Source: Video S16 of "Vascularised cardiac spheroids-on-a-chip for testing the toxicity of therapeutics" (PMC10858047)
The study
The authors make human cardiac spheroids from iPSC-derived cardiomyocytes, cardiac endothelial cells and cardiac fibroblasts (4:2:1, about 3800 cells plated per spheroid). They keep them in suspension in low-attachment wells, or embed them in fibrin or in microfluidic chips with a microvascular network, and compare their responses to drugs.

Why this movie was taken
It belongs to the test of vandetanib, a tyrosine kinase inhibitor used against thyroid cancer and associated with cardiac side effects. Spheroids were filmed before, 3 min after and 120 min after adding the drug; this is the 3 min recording, with 10 µM vandetanib (0.1% DMSO carrier), after 10 days of culture. The supplement says the spheroid is in a chip, but its caption repeats that of Videos S12-14; the file order and the isolated round spheroid suggest suspension culture, so the format is unsure. Single-panel bright field, 10x objective, no fluorescent markers. The methods give filming at 60 frames per second; the real interval between frames in this file is not stated. No scale bar or clock.

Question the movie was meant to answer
What is the spheroid's contractile activity shortly after drug exposure, and at what rate does any beating occur?

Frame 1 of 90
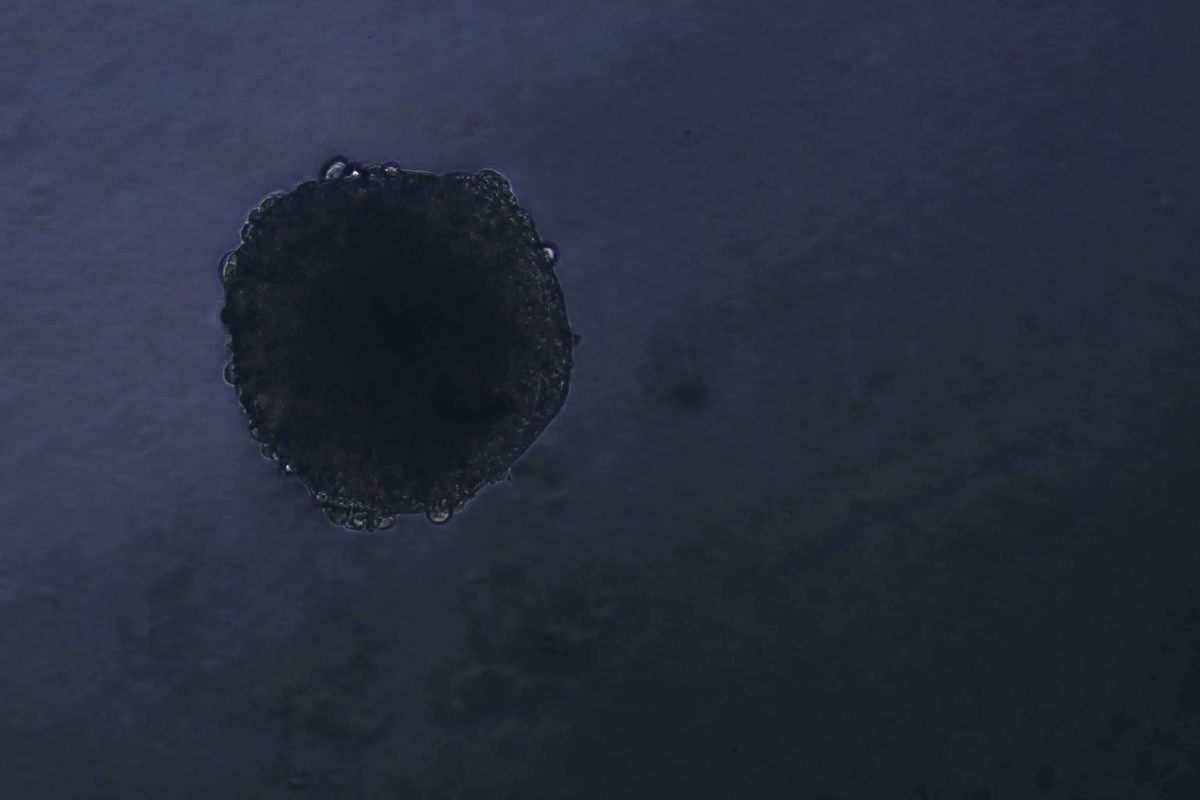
Cardiomyocytes, endothelial cells and fibroblasts have packed into one cohesive microtissue, whose body is thick enough to block most of the light at its centre. Part of the margin is smooth and taut, as expected of cells held together by adhesion and cortical tension, while rounded cells or large blebs bulge elsewhere. These are probably loosely attached or dying surface cells, and they cannot be blamed on the drug without the pre-drug recording. No sprouts or surrounding vessels are visible, which fits suspension culture but does not prove it.

In such tissues, iPSC-derived cardiomyocytes typically fire spontaneously. Gap junctions spread each action potential, calcium entry triggers release from the sarcoplasmic reticulum, and sarcomeres shorten together, tugging the rim inward. Fibroblasts supply matrix and mechanical coupling; endothelial cells add paracrine signals. Bright field cannot tell the three types apart here.

Vandetanib inhibits VEGFR, EGFR and RET, and is also known to block hERG potassium current, delaying repolarisation. Three minutes suits a direct effect on ion channels better than slow loss of cells through kinase inhibition. The spheroid is structurally intact now, but one frame cannot show whether it is contracted, relaxed or quiescent; rhythmic displacement of the rim will be the test.

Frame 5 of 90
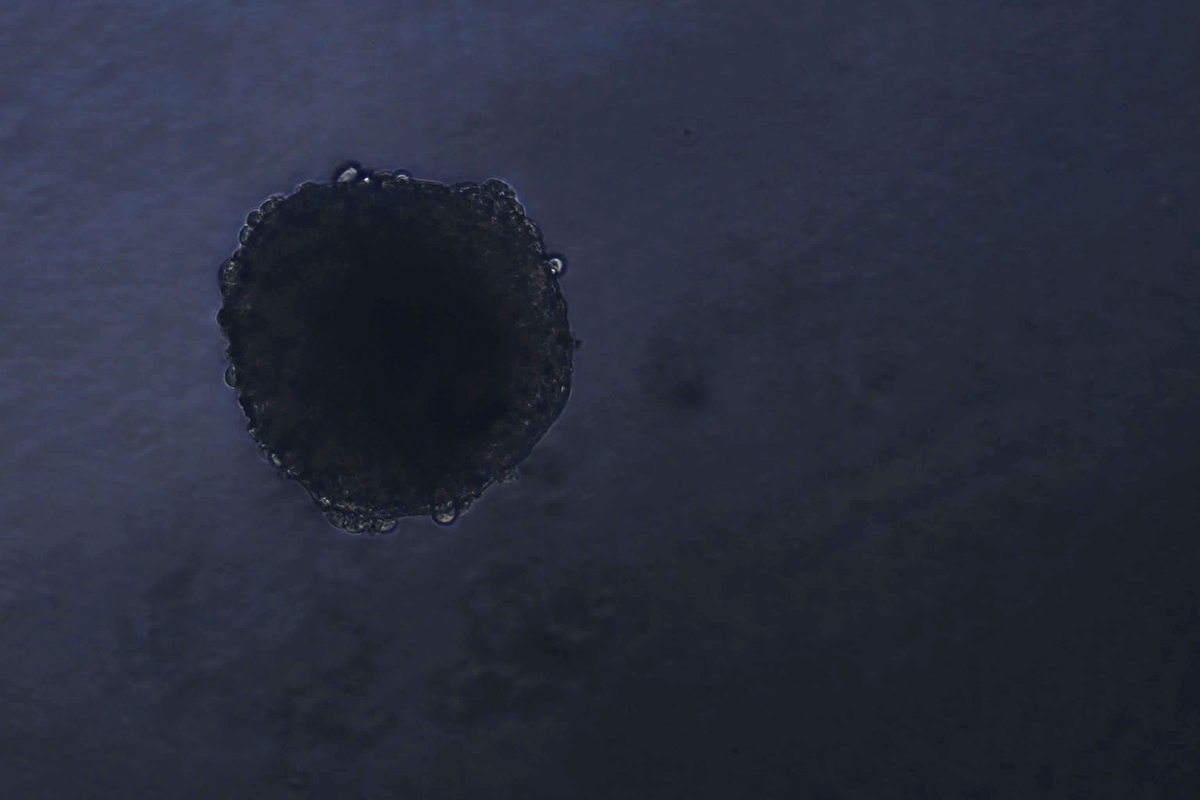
The spheroid contracts: the stroke is already under way by frame 2 and has its largest displacement of this interval at frame 5. The lower-left surface cells first slide up toward the left flank, which bulges slightly as the right margin draws in by about 1% of the diameter. The upper cells then shift rightward by about 3% of the diameter, the upper margin sinks by nearly 2%, and the upper-right cells are carried down while the left flank starts to return. Debris in the surrounding medium stays put, so this is not stage movement, and the uneven displacement argues against simple drifting or rolling, although a small tilt could contribute.

The speed and sequence would fit calcium-triggered sarcomere shortening in coupled cardiomyocytes, with matrix and adhesions passing the force to the surface cells. Because the tissue is nearly incompressible, shortening in one direction should push it out elsewhere. The asymmetry may reflect uneven cardiomyocyte alignment or attachment.

If this is a beat, excitation and contraction still work 3 min after vandetanib. The rim has yet to return, so neither relaxation nor rate can be judged.

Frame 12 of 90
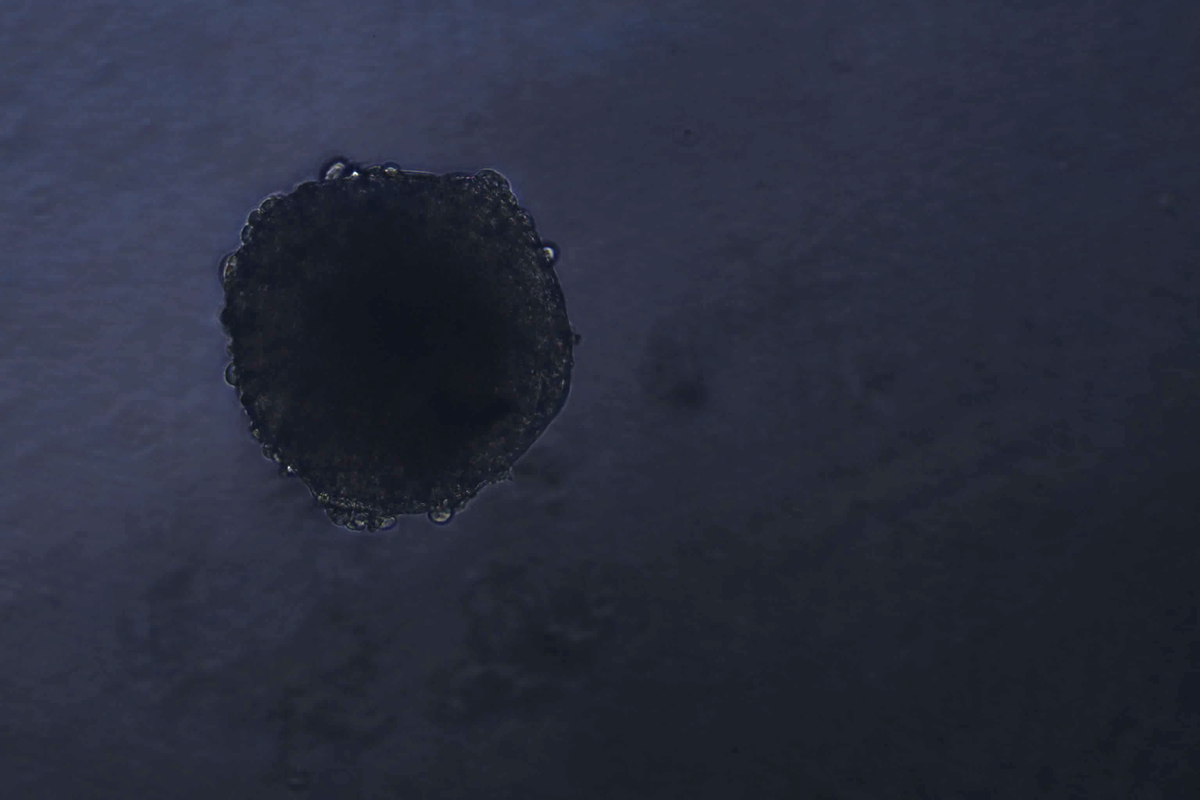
The spheroid now probably relaxes, completing the contraction suspected earlier. By frame 6 the lower-left surface cells are back near their starting place, and the upper-right cells have recovered more than half of their displacement. The upper margin moves back outward as its cells slide along the surface. Recoil is nearly complete by frames 8–9, and the rim then holds nearly still through frame 12, as expected of a pause between beats.

In cardiomyocytes, SERCA and the sodium-calcium exchanger clear cytosolic calcium, cross-bridges detach, and titin and matrix return stored elastic energy. The same processes probably drive this recoil. A transient tilt caused by the contraction could explain part of the sideways motion.

Vandetanib has therefore not visibly locked the tissue in contraction at 3 min. However, hERG block could prolong repolarisation without being obvious in rim motion, and judging it needs the pre-drug recording. One cycle gives no beating rate, especially without a known frame interval.

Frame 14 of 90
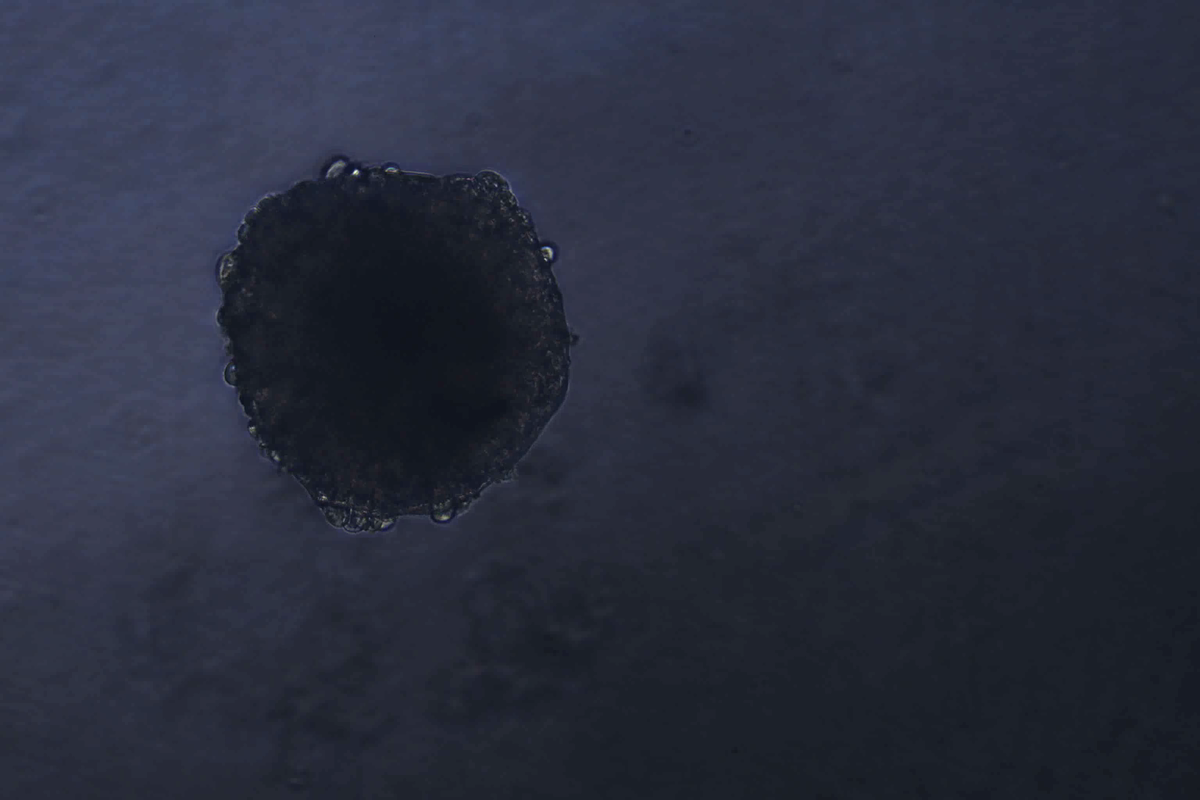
The spheroid has probably begun a new contraction, ending the pause. It barely changes at frame 13, then moves abruptly by frame 14: surface cells on the lower-left rim slide up toward the left flank, which bulges slightly outward, while the right margin draws in. The upper rim and bottom clump stay nearly in place, so the tissue is deforming rather than drifting.

The sudden onset fits a fresh action potential triggering calcium release across coupled cardiomyocytes. The first contraction opened the same way at frame 2, with the left side moving before the upper margin, so this is probably the early phase of the same stroke rather than activation from another site; a twist or tilt could contribute.

If it is a second beat, pacemaking persists 3 min after vandetanib. Onsets about 12 frames apart would mean roughly 5 beats per second at 60 frames per second, implausibly fast, so each frame of this file probably spans more time than that. A premature beat after delayed repolarisation cannot be distinguished here.

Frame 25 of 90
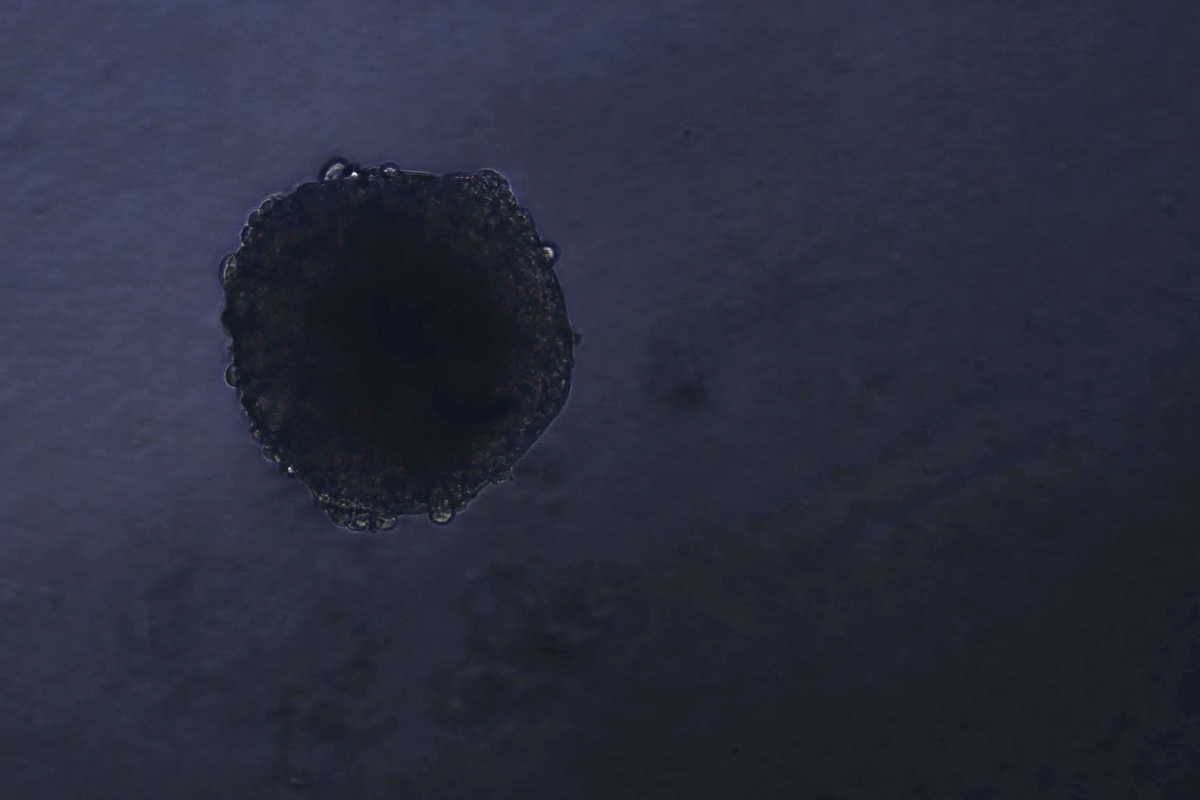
The spheroid completes a second contraction and relaxes, which supports repetitive beating 3 min after vandetanib. By frames 17–18 the upper and upper-right rim cells have slid rightward and down as the upper margin draws in, much as in the first cycle, while the left flank and lower-left cells are already returning. Much of the upper movement reverses by frame 19 and nearly all by frame 21. The rim then stays quiet through frame 25.

The frame 14 movement therefore was the early phase of the same stroke, not a separate beat from another site. Action potentials usually cross tissue this small within milliseconds, so the lower-left-to-upper order probably reflects uneven shortening, twist or tilt more than conduction delay.

The prompt recoil suggests that calcium clearance and cross-bridge detachment still work, but does not exclude prolonged repolarisation. The two contraction peaks lie roughly 12 frames apart; a rate in beats per minute still needs the true frame interval, and regularity needs more cycles.

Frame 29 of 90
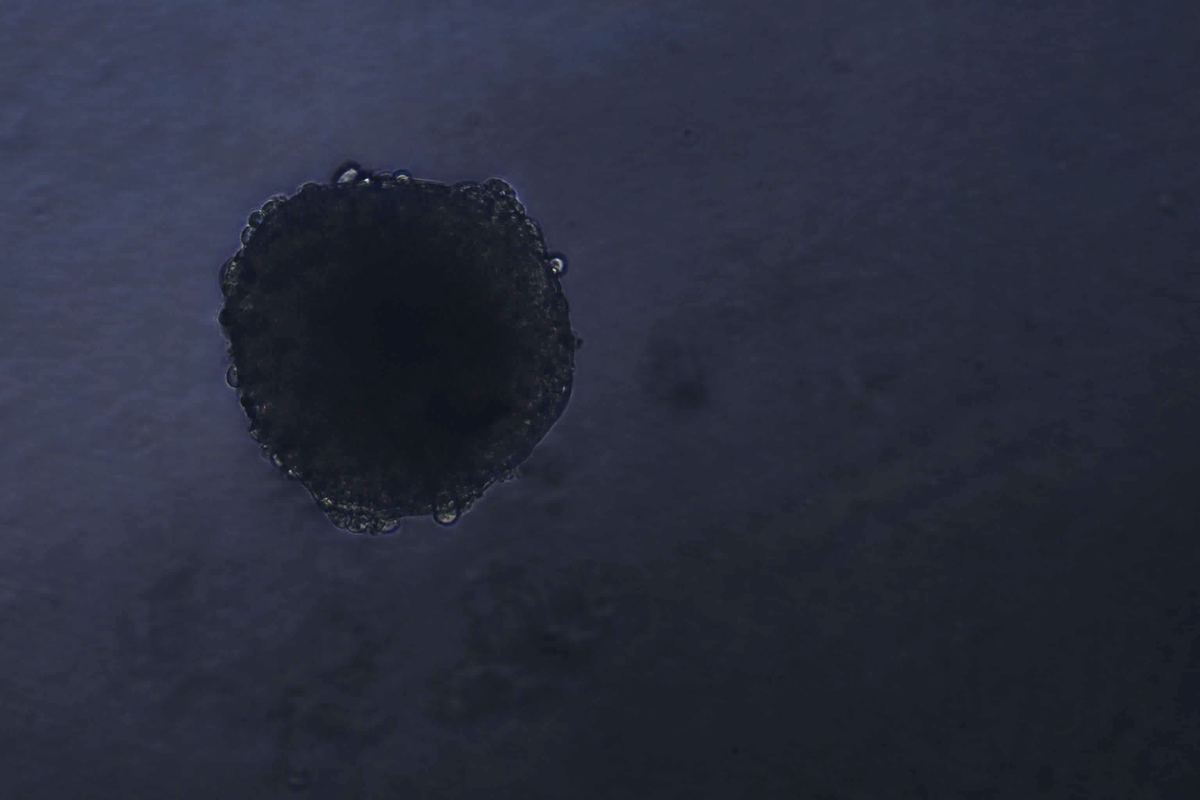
The spheroid starts a third contraction with the same choreography as the second, so its beating now looks rhythmic 3 min after vandetanib. By frame 27 the lower-left surface cells have slid up toward the left flank and the right margin has drawn in slightly. The upper rim cells then shift rightward, and by frame 29 the upper margin is pulled inward with the upper-right cells carried down, while the lower-left cells have already returned.

This repeated order suggests a fixed mechanical layout, probably set by cardiomyocyte alignment, matrix and resting contacts, with one dominant pacemaker driving coupled cells. The early lower-left return could mean that regions shorten and recoil unequally, or that the tissue rocks as it contracts.

Onsets near frames 14 and 26–27 lie about 12–13 frames apart, matching the earlier peak spacing. No dropped or premature beat is evident, but three cycles cannot exclude arrhythmia from hERG block, and recoil of the upper margin is still to come.

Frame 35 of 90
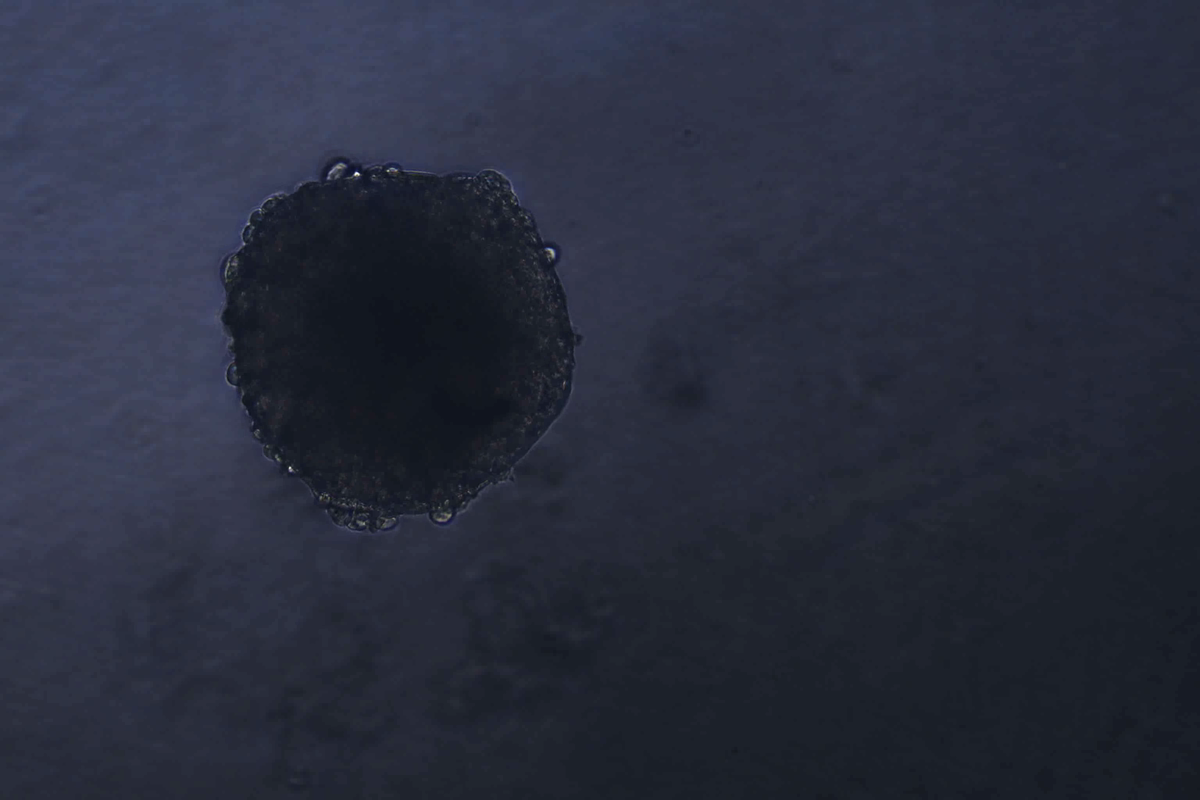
The spheroid completes its third contraction and returns to rest, as expected if it is driven by one repeating pacemaker signal. The upper surface cells slide back leftward and the upper-right cells rise again; most of this recoil is done by frame 31, a small remainder by frame 32, and the rim then stays nearly still through frame 35. As calcium is cleared and cross-bridges detach, stored elastic strain probably returns the surface cells to their earlier resting positions.

The three relaxations end near frames 9, 21 and 32, roughly 11–12 frames apart, so the cycle is regular within the sampling. Motion fills about half of each cycle and rest the other half. If frames are evenly spaced, that fraction does not depend on the unknown interval, so it could be compared with the pre-drug film.

Vandetanib has therefore not visibly impaired mechanical relaxation at 3 min, although rim motion cannot measure repolarisation. The quiet rim probably reflects diastole, during which pacemaker cells would be depolarising toward threshold.

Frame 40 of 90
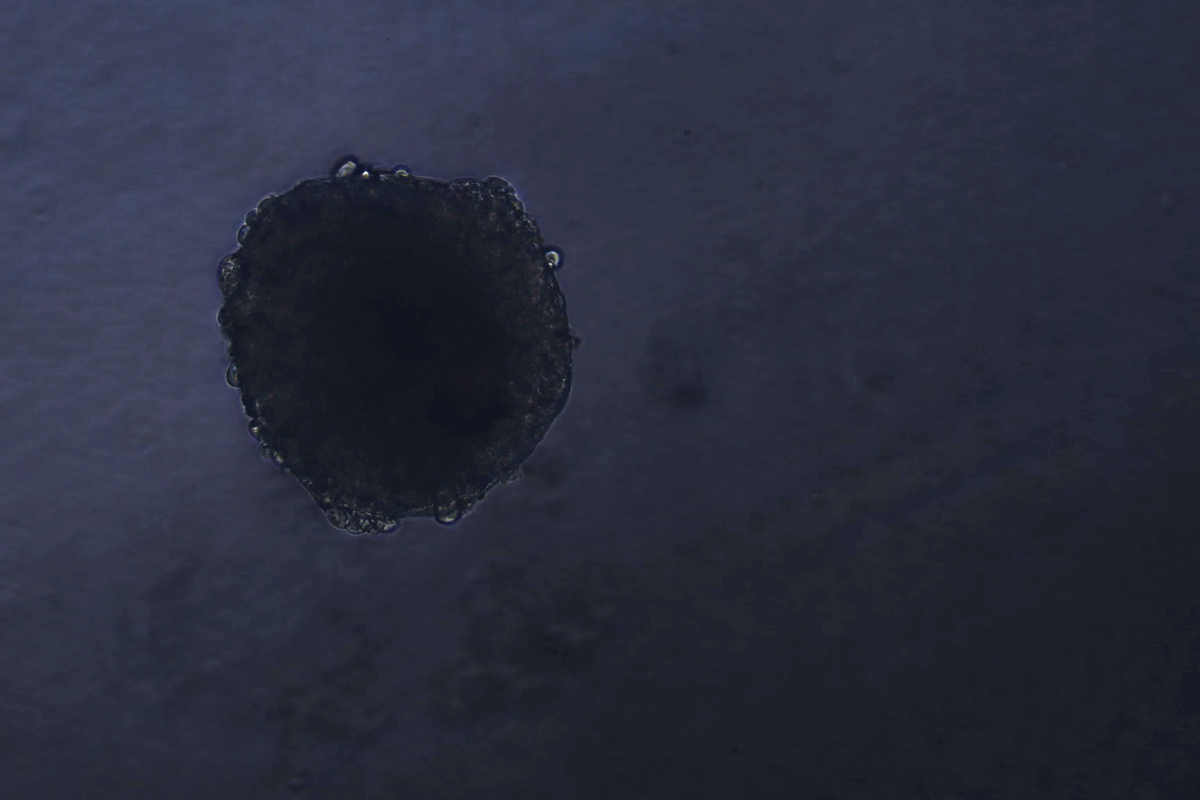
The spheroid ends its diastolic pause and begins a fourth contraction, so its pacemaker is still firing on schedule. The rim stays almost still through frame 38. By frame 39 the lower-left surface cells have slid up toward the left flank and the right margin has drawn in slightly. At frame 40 the upper rim cells shift rightward, the upper margin starts to sink and the upper-right cells are carried down, so the stroke is still developing.

Onsets near frames 14, 26–27 and 39 are about 12–13 frames apart, with no clear drift. The quiet pause also shows no small extra twitch. Aftercontractions can accompany spontaneous calcium release or afterdepolarisations, the latter a known risk of hERG block, but weak or rare ones could be missed here.

The repeated order supports stable coupling and force transmission. Human iPSC-derived cardiomyocytes often beat at about 0.5–1 Hz; that would imply roughly 80–160 ms between frames, but this is inference, not a measured rate.

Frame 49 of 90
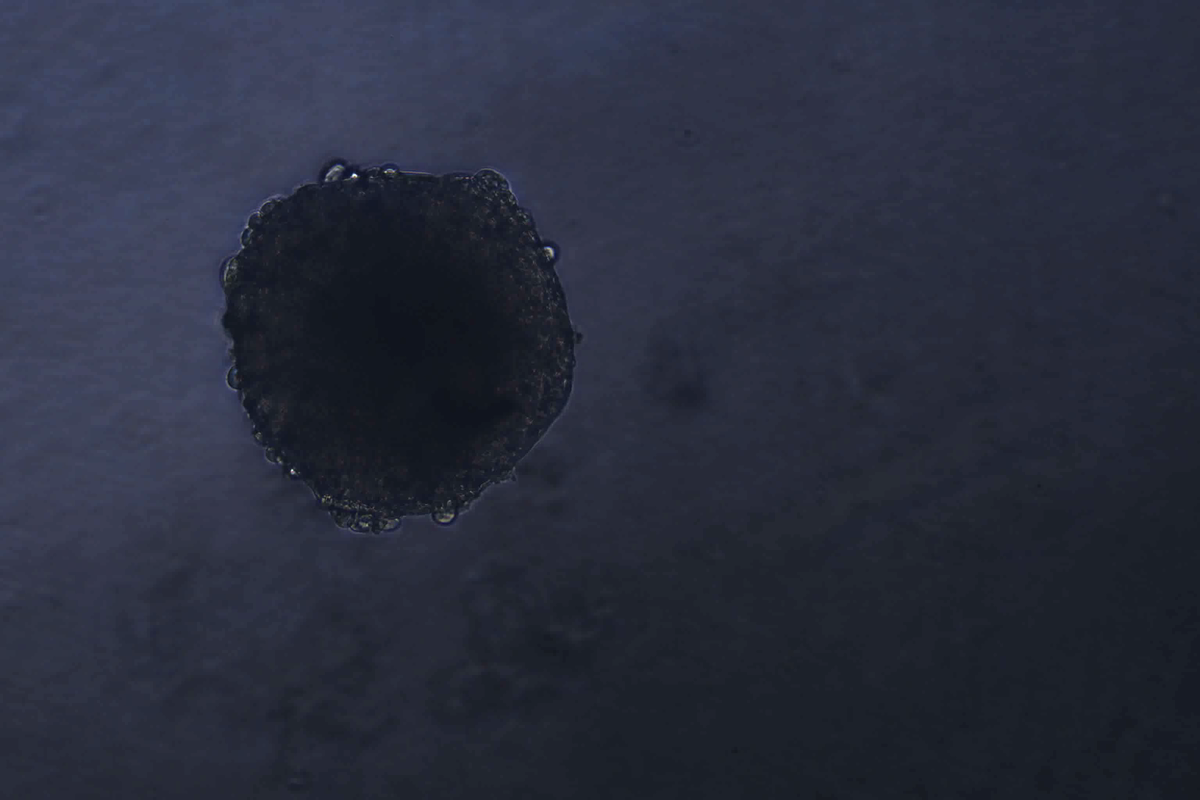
The spheroid has finished its fourth contraction and is back in its diastolic pause, so its cardiomyocytes are still releasing tension after each beat. The upper cells reach their largest recorded displacement at frame 42, when the lower-left cells and left flank are already returning. By frame 43 the upper cells have slid back leftward and the upper-right cells have largely risen. A small remainder is gone by frames 44–45, and the whole rim then holds almost still through frame 49.

This recoil ends about 12 frames after the previous one, matching earlier cycles. No extra twitch is evident as the rim settles or rests, although a brief one could be missed.

In other iPSC-cardiomyocyte preparations, hERG block can slow beating and make it irregular (PMC7582727). The steady cycle shows no such change developing within this recording, but any shift that occurred before filming would appear only against the pre-drug film.

